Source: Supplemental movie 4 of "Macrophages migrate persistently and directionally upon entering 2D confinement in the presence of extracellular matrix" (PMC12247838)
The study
The authors place mouse bone marrow-derived macrophages in wells punched in a 1% agarose gel in a glass-bottom dish, film cells that crawl under the gel (confinement), and test how confinement, fibronectin and the Arp2/3 complex affect migration.

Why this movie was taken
It belongs to the condition in which the glass was pre-coated with uniform 10 µg/mL fibronectin, with only media in the center well and no applied gradient. Cells are functionally wild-type (Ink4a/Arf-null line, no tamoxifen). The field is Zone 2, under the agarose, about one field of view beyond the cell well edge, on the (−) side, the side facing away from the center well. Whether the well is the close (1.25 mm) or far (2.5 mm) one is not stated. Single grayscale panel, apparently transmitted-light relief contrast, 20X; no fluorescence is shown. Methods give one image per 10 min for 16 h; no clock is printed. Scale bar 100 µm.

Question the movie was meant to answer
How do macrophages under agarose move on a uniform fibronectin coating, on the side facing away from the center well?

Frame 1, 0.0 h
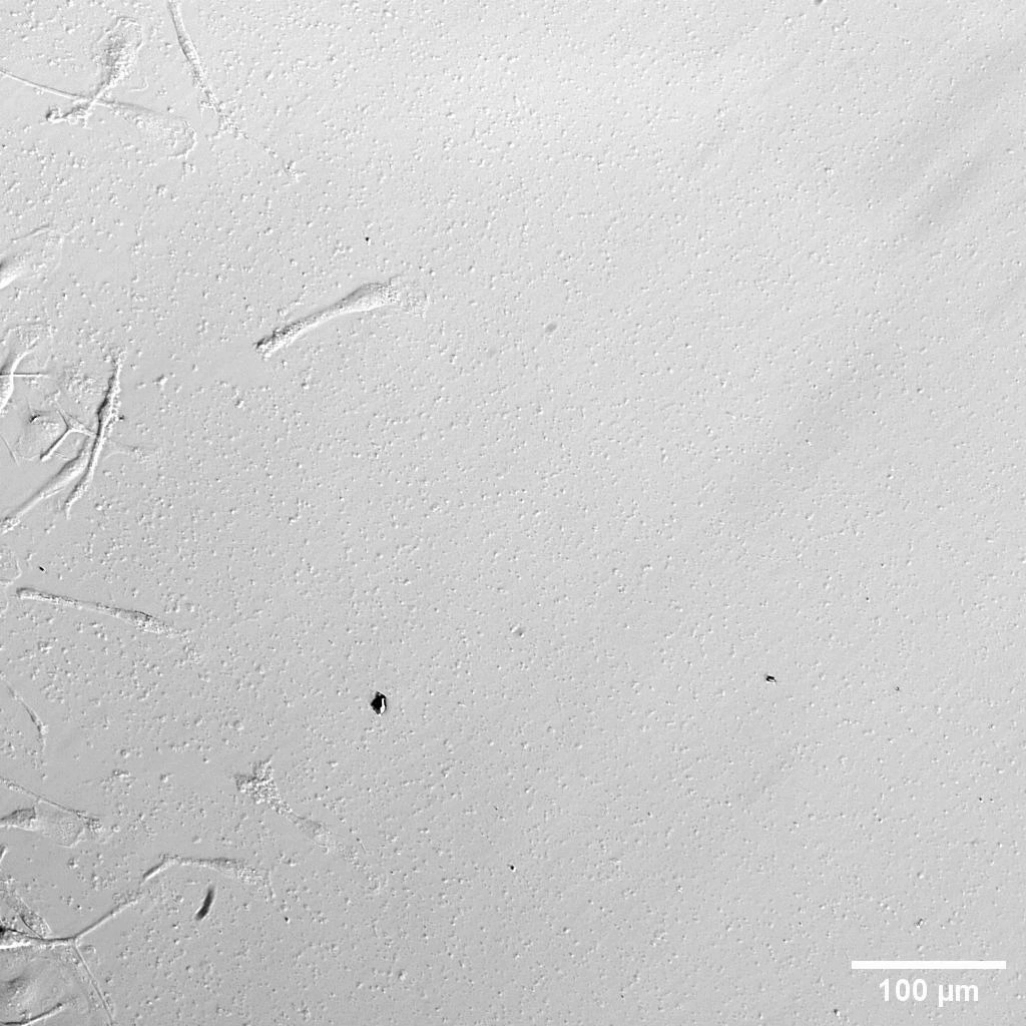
Bone marrow-derived macrophages have squeezed out of their well and are crawling in the thin space between fibronectin-coated glass and agarose. In macrophages generally, Arp2/3 builds branched actin that pushes out a broad lamellipodium, integrins grip fibronectin and engage the actin network, and myosin II helps pull in the rear; the gel overhead adds a second surface to push against and flattens the cell. Here Arp2/3 is intact, fibronectin is uniform and no gradient is applied, so the movie tests what direction and persistence cells show without an imposed cue, on the side facing away from the center well.

Invasion is at an early stage in this zone. Macrophages crowd and overlap along one edge, presumably nearest their well, a few have moved ahead singly, and most of the coated surface is still empty. Many cells are drawn out to roughly 100 µm, and their low relief fits flattening under the gel. The leading single cell has a narrow, high-relief end toward the crowd and a thin, spread end toward open ground, probably its tail and lamellipodium. Several others have similar polarity, which suggests outward travel, but one frame cannot show motion. Crowding behind them or a self-made gradient could bias such movement even on uniform fibronectin.

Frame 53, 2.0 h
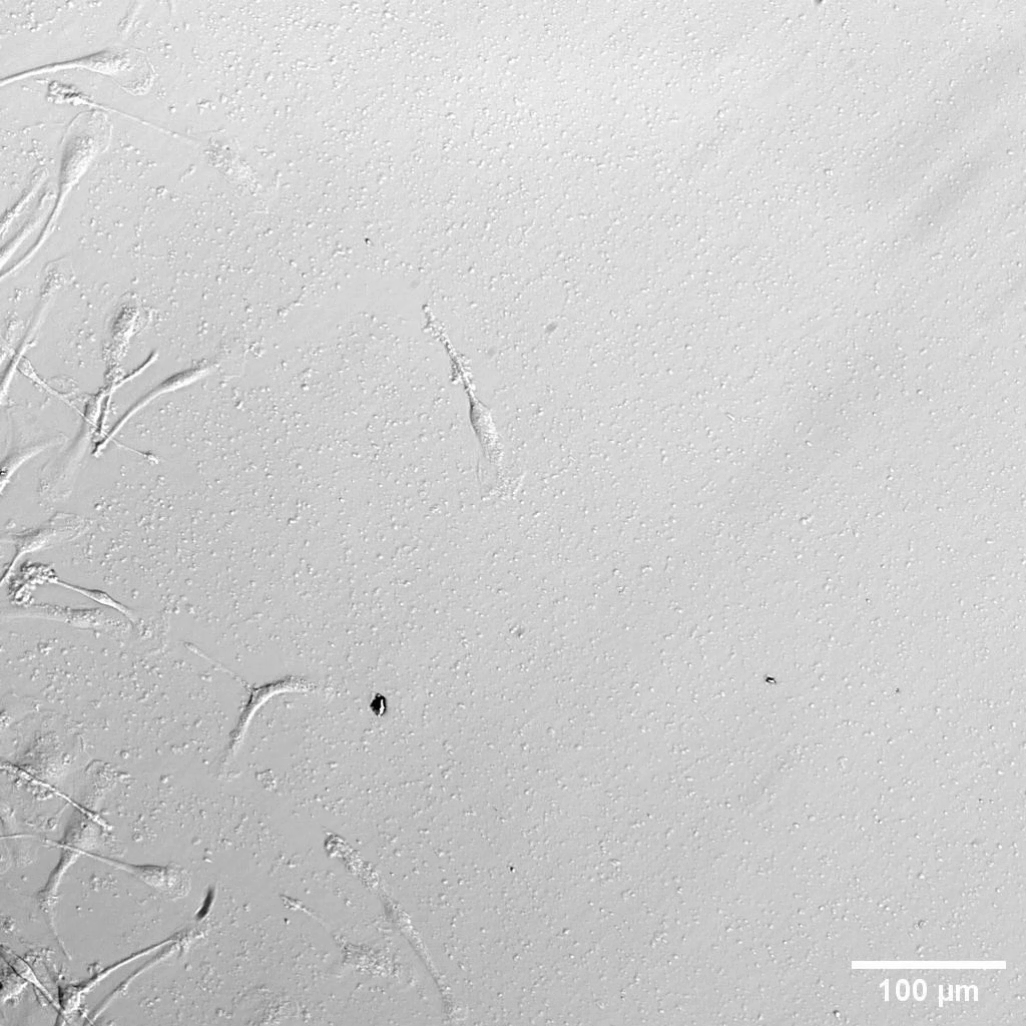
The macrophages are now clearly migrating, and the polarity suspected earlier holds: thin, spread ends lead and narrow ends follow. Several cells move away from the crowd at roughly 1 µm/min, as expected if front protrusion and fibronectin adhesion are coupled to myosin-driven tail release, though none of these molecules is visible here.

The leading cell shortens as its tail comes in, turns nearly 90°, then re-elongates along the new heading. With uniform fibronectin and no applied gradient, this probably reflects a new protrusion outcompeting the old front. Another cell's front broadens into a fan, then splits into two arms with a concave edge between them while a thin tail lingers; the arms appear to be pulling against each other, so the cell has not yet settled its direction. A lower cell instead keeps its course, dragging a bulky, granular rear.

Outward travel is not universal: one upper cell withdraws its outward process and leaves the field. Open space, crowding or self-made cues could explain the outward bias.

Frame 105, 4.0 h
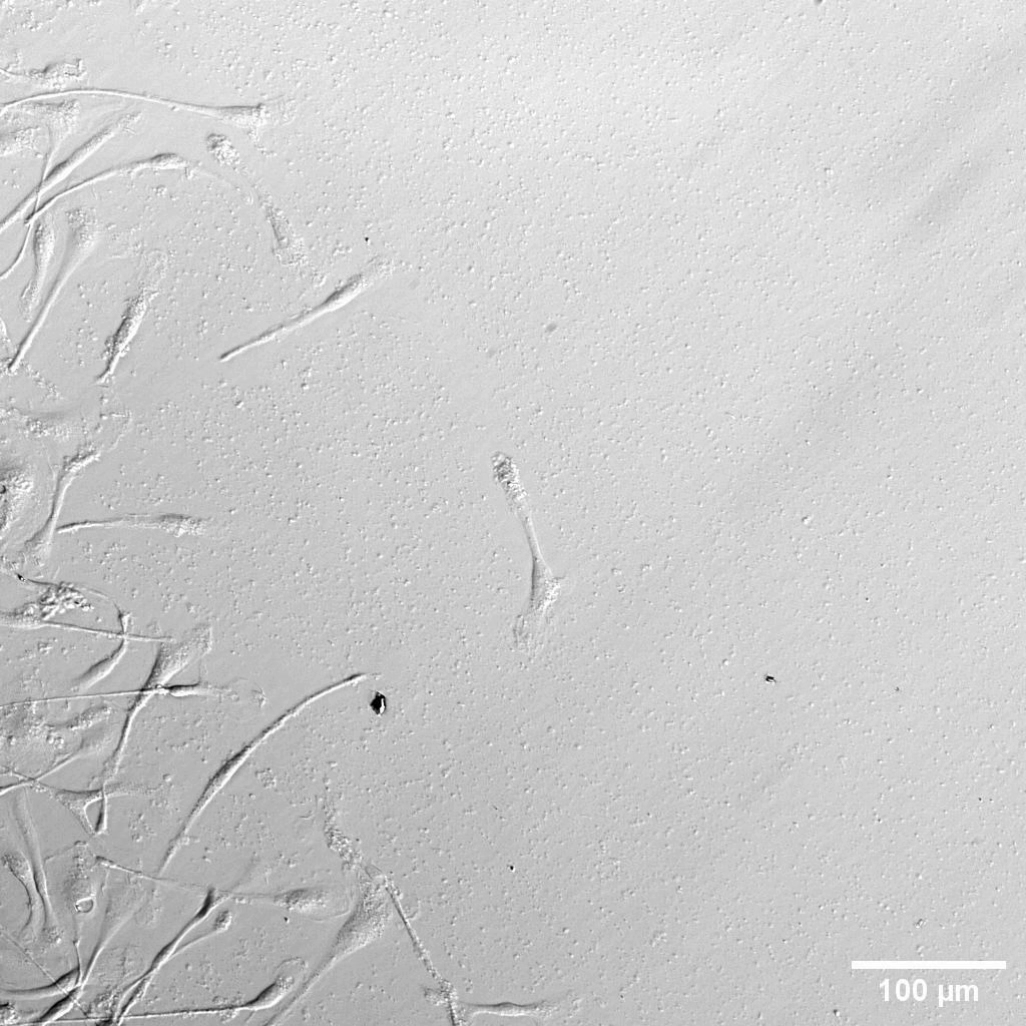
More macrophages are invading from the crowd, but their headings diverge, so the outward movement is only a partial bias. One upper cell frees its anchored tail and migrates straight out at about 1 µm/min. The leading cell travels nearly as fast, yet mostly alongside the crowd's edge; its front then broadens and forks, with one lobe bending back toward the crowd.

The two-armed cell loses its lingering tail and stretches into an arc nearly 200 µm long. Its body slides into the crowd-side arm and the outer tip starts to retract, so the tug-of-war now favours return. Probably adhesions at the outer arm are yielding to actomyosin pull, with no external cue needed.

The lower cell no longer keeps its course: from about 3.3 h its granular rear stops following and extends back the other way, suggesting reversed polarity. A neighbour had touched its front half from about 2.5 h and squeezed across to the far side by about 3.2 h, and a fan-fronted cell reached its rear half at about 3.3-3.5 h. Contact may therefore have helped trigger the reversal, although a spontaneous loss of the old front would look the same.

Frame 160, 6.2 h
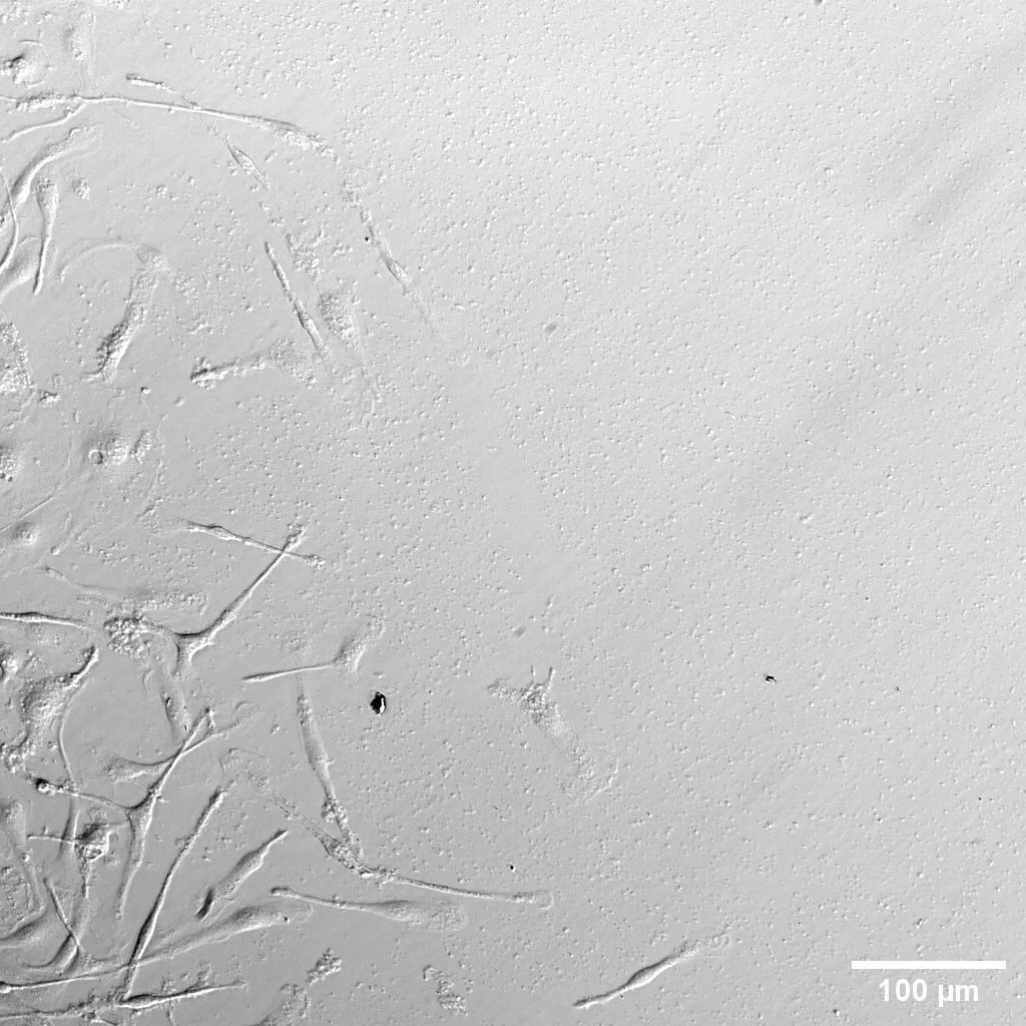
Macrophages keep migrating into the open space as individuals, each settling its own contest between fronts, so the outward bias remains partial. The former leading cell makes this clearest: its front forks, it briefly has three arms, then the crowd-side arm shortens and the body follows the arm angled away. Spiky stubs at its withdrawing end are probably retraction fibres, still held by adhesions. A bottom cell, the one that squeezed across the granular cell, shows the alternative, keeping one front and moving outward at about 0.7 µm/min with only a slight turn; it is now the farthest out.

The two-armed cell completes its choice, pulling its outer tip over 100 µm back toward the crowd. The granular cell's reversal also holds: its old rear spreads into a front while its former leading process is drawn in.

The upper cell that had gone straight out appears to turn along the crowd's edge after its tail meets a neighbour. Contact may have redirected it, but spontaneous front splitting would suffice.

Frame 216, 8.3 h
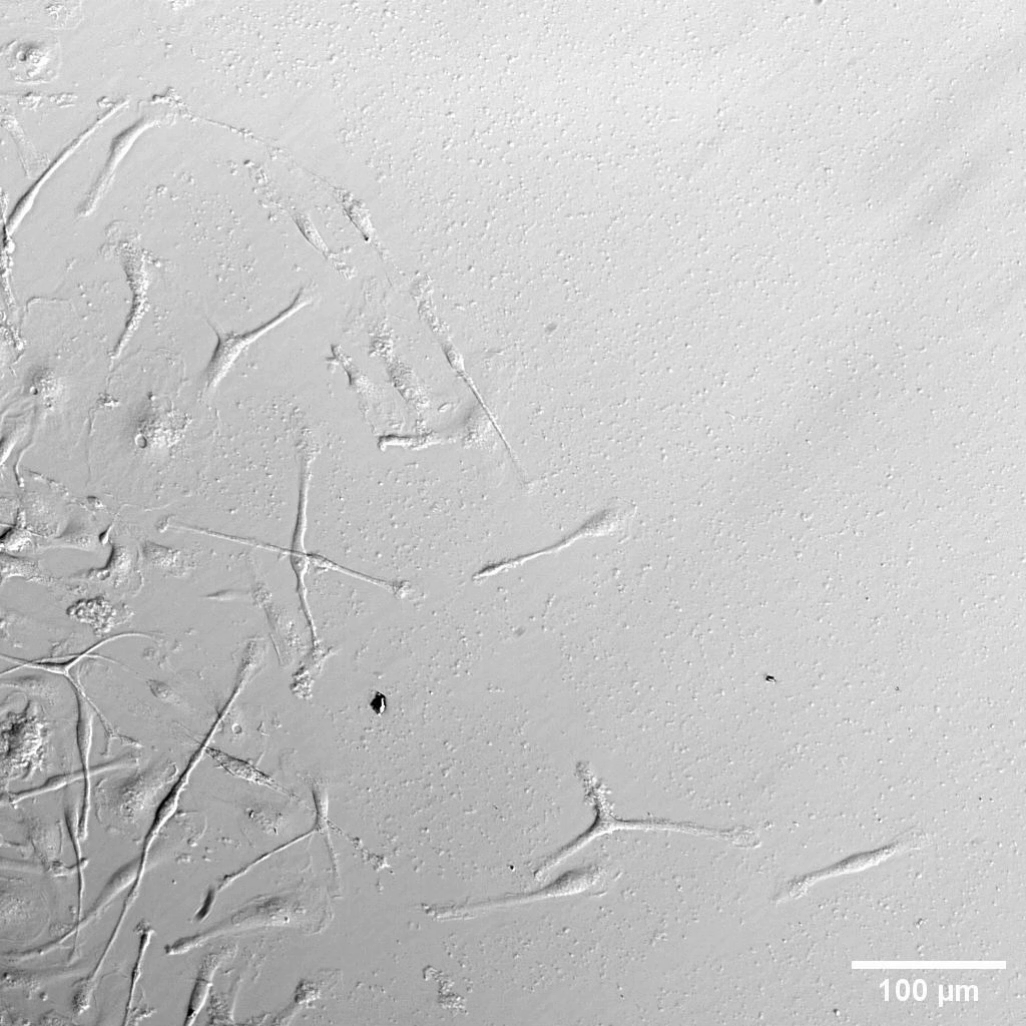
The macrophages that hold a single front are spreading farthest, while those that keep forking lose ground. The lowest cell stays spindle-shaped, with front and tail advancing together, and still leads outward at about 1.1 µm/min. Another cell, which began with a small fan and a thin tail, moves faster, roughly 1.4 µm/min. Their tails probably release adhesions as fast as the fronts form them.

The former leading cell commits to its outward-angled arm, then forks again. By the end it has three arms: a granular remnant behind, one arm angled back and one stretching outward over about 100 µm. Forking thus looks like a recurring state of its own front, needing no external cue.

The fan-fronted cell that had met the granular cell now reverses in its turn: its body moves back toward the crowd as its long outward process withdraws roughly 100 µm. The granular cell itself, already reversed, does not return to the crowd but travels along its edge at nearly 1 µm/min. There it crosses an elongated cell without obvious recoil, so contact does not always redirect a cell. The elongated cell stretches outward while its rear stays put, probably still anchored.

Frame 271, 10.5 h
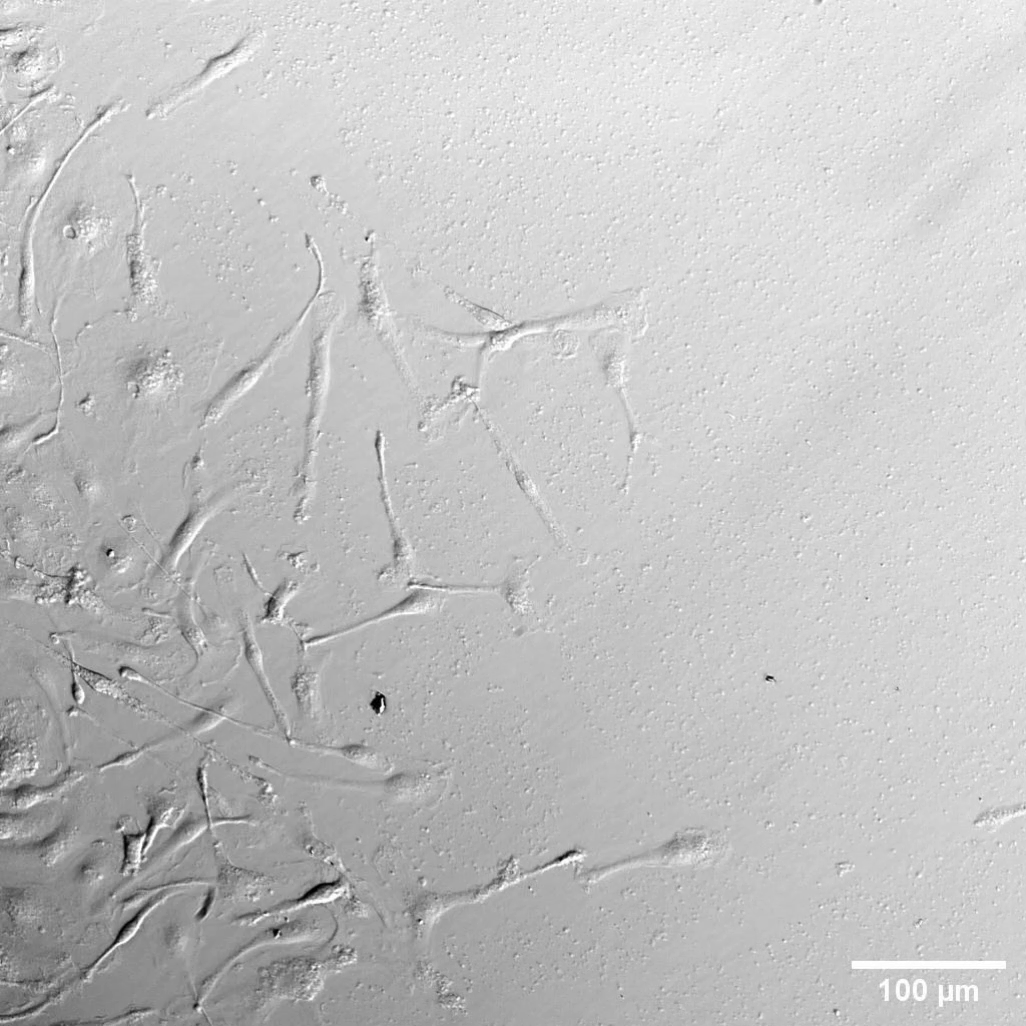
The crowd now grows by division as well as arrival. A cell within it is still flat at 8.7 h, is a round ball by 8.8 h and a pair of round daughters by 9.2 h, and both are flattening again by 9.5-9.8 h. Mitotic rounding normally involves loosening adhesions and stiffening the cortex, so the cell can evidently do this beneath the gel; Ink4a/Arf loss favours such proliferation.

The stretched cell supports the anchored-rear idea. Its tail holds until about 9.2 h, then slides forward about 100 µm in half an hour, over 3 µm/min, while the front advances more slowly, shortening the cell by more than half, probably as adhesions fail under actomyosin tension.

The three-armed former leader withdraws its outward arm by over 100 µm and moves back toward the crowd. A fan-fronted cell passes alongside and keeps going outward at about 0.7 µm/min, so the same open space does not dictate one heading. The farthest spindle cell, still near 1 µm/min, is leaving the field, while another outward cell shortens, turns and re-elongates along the crowd's edge.

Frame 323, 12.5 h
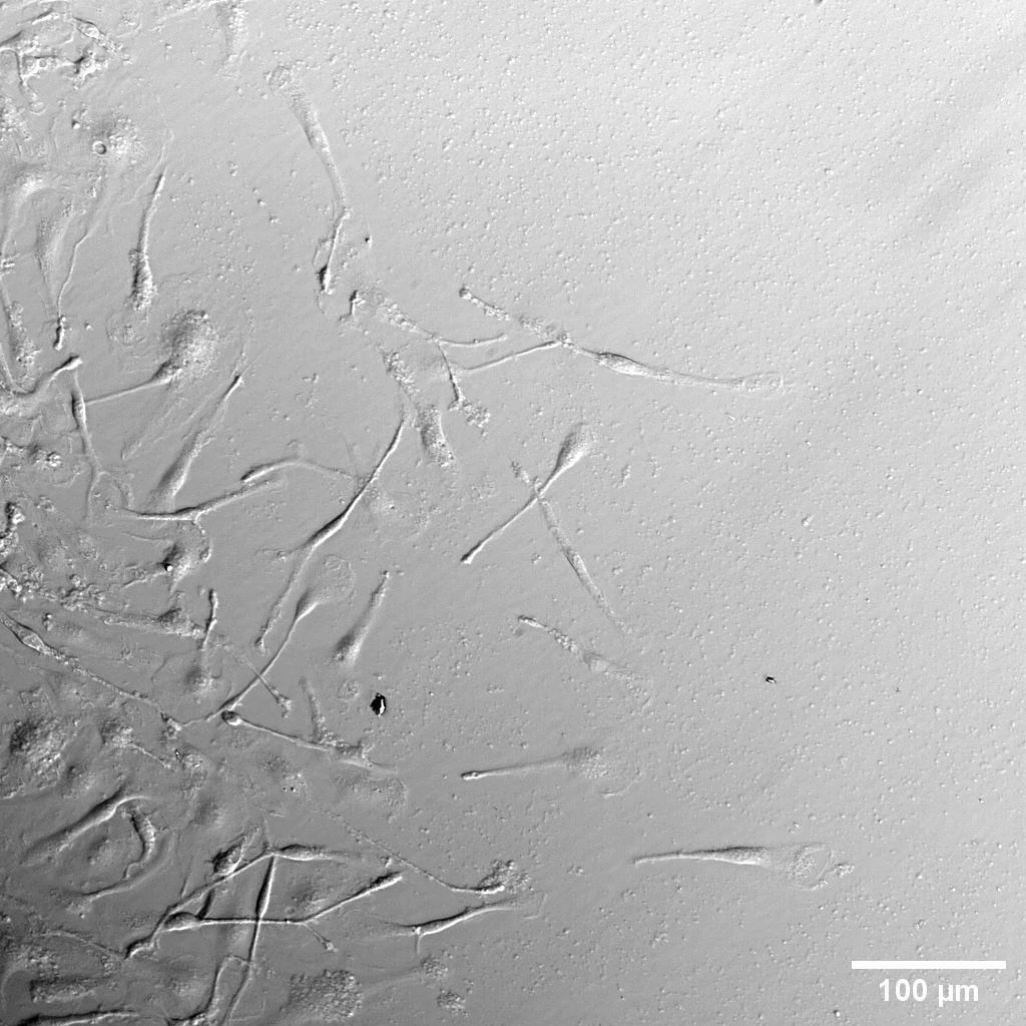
The macrophages now show how much travel depends on coordinating the two ends of the cell. One lower cell emerging from the crowd keeps a single front and moves outward at about 1 µm/min, its tail following at a similar rate. The fan-fronted cell ahead of it falters: its front stalls from about 11.2 h and its crowd-side end spreads into a second broad front by 11.8-12.0 h. The outward front then wins, and by 12.5 h the cell again has a broad outer end and a thin tail. Near the crowd, a long cell's front stalls while its tail creeps, then slides in at about 1.2 µm/min after 11.8 h, so the cell mainly shortens; tail adhesions are probably yielding to actomyosin pull.

In a tangle of overlapping cells farther out, one extends a thin outward process at about 2 µm/min between 11.5 and 12.2 h, then slows. The overlap leaves its identity uncertain.

Heading remains each cell's own: one travels over 100 µm along the crowd's edge, and two others cross without visible recoil. The crowd also gains another pair: a cell rounds up by about 11.2 h, is two round bodies by 11.5 h and is flattening by 12 h. The farthest spindle cell has left, so this field underestimates how far the cells spread.

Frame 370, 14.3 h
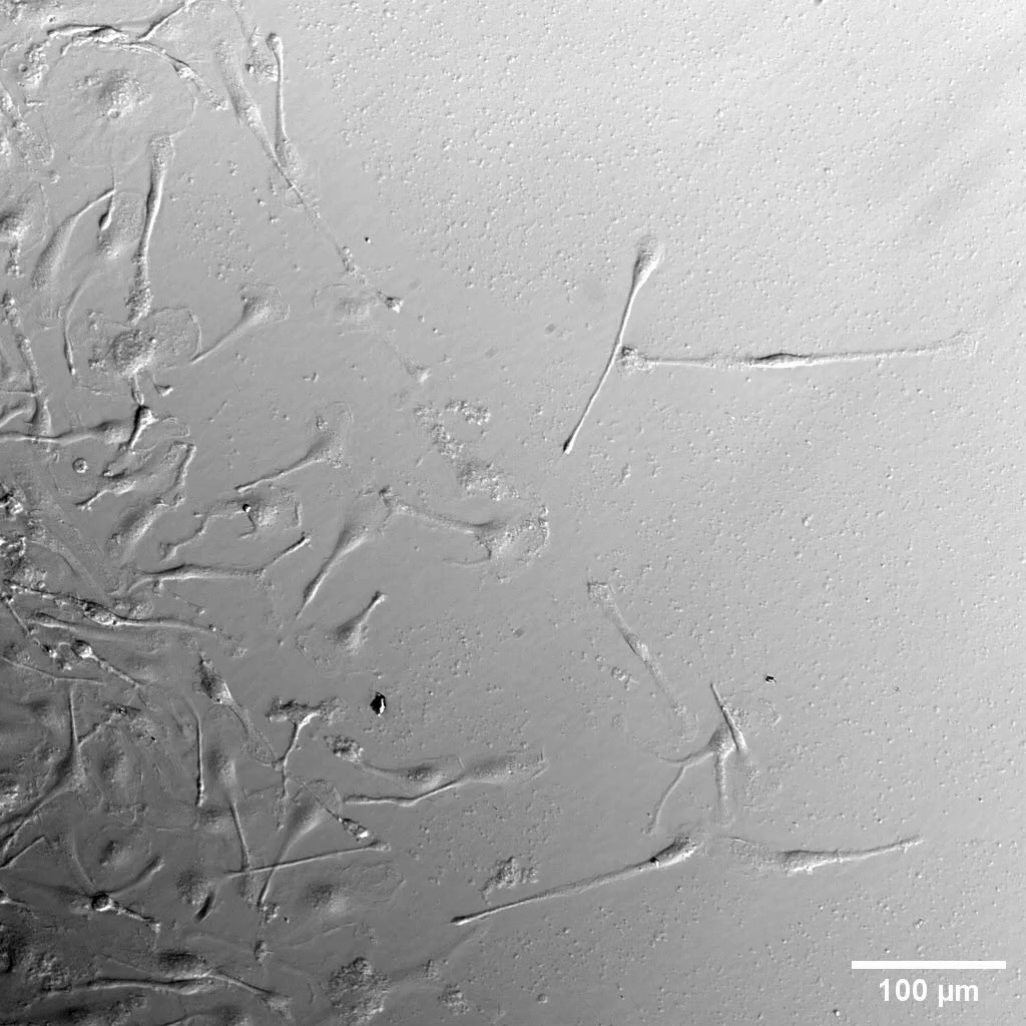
The macrophages mostly pass one another without changing course, while one outward-moving cell loses its polarity. A club-shaped cell travelling along the crowd's edge crosses an elongated cell at about 13.4 h. Both keep their headings at roughly 1.1 µm/min, and the elongated cell holds its length above 200 µm because front and tail advance together. This again weakens contact repulsion as the main steering cue.

The lower outward cell, which had already faltered and recovered once, stalls again after about 13.7 h. Its outer end narrows while its crowd-side end broadens, so front activity is shifting toward the rear, though its body has not yet turned back. Another cell approaches that end at about 1 µm/min, but the outer end has already narrowed by 13.8 h, shortly before the two meet.

Within the crowd, a large flat cell probably divides beneath the gel: it is round by 13.0 h, a cluster of three or four rounded lobes at 13.2-13.4 h and spreading again by 14.0 h. More than two lobes could mean a multipolar division, perhaps of a polyploid cell, or strong blebbing. Farther out, a long outward process withdraws by over 50 µm, so a protrusion does not commit the cell to a heading.

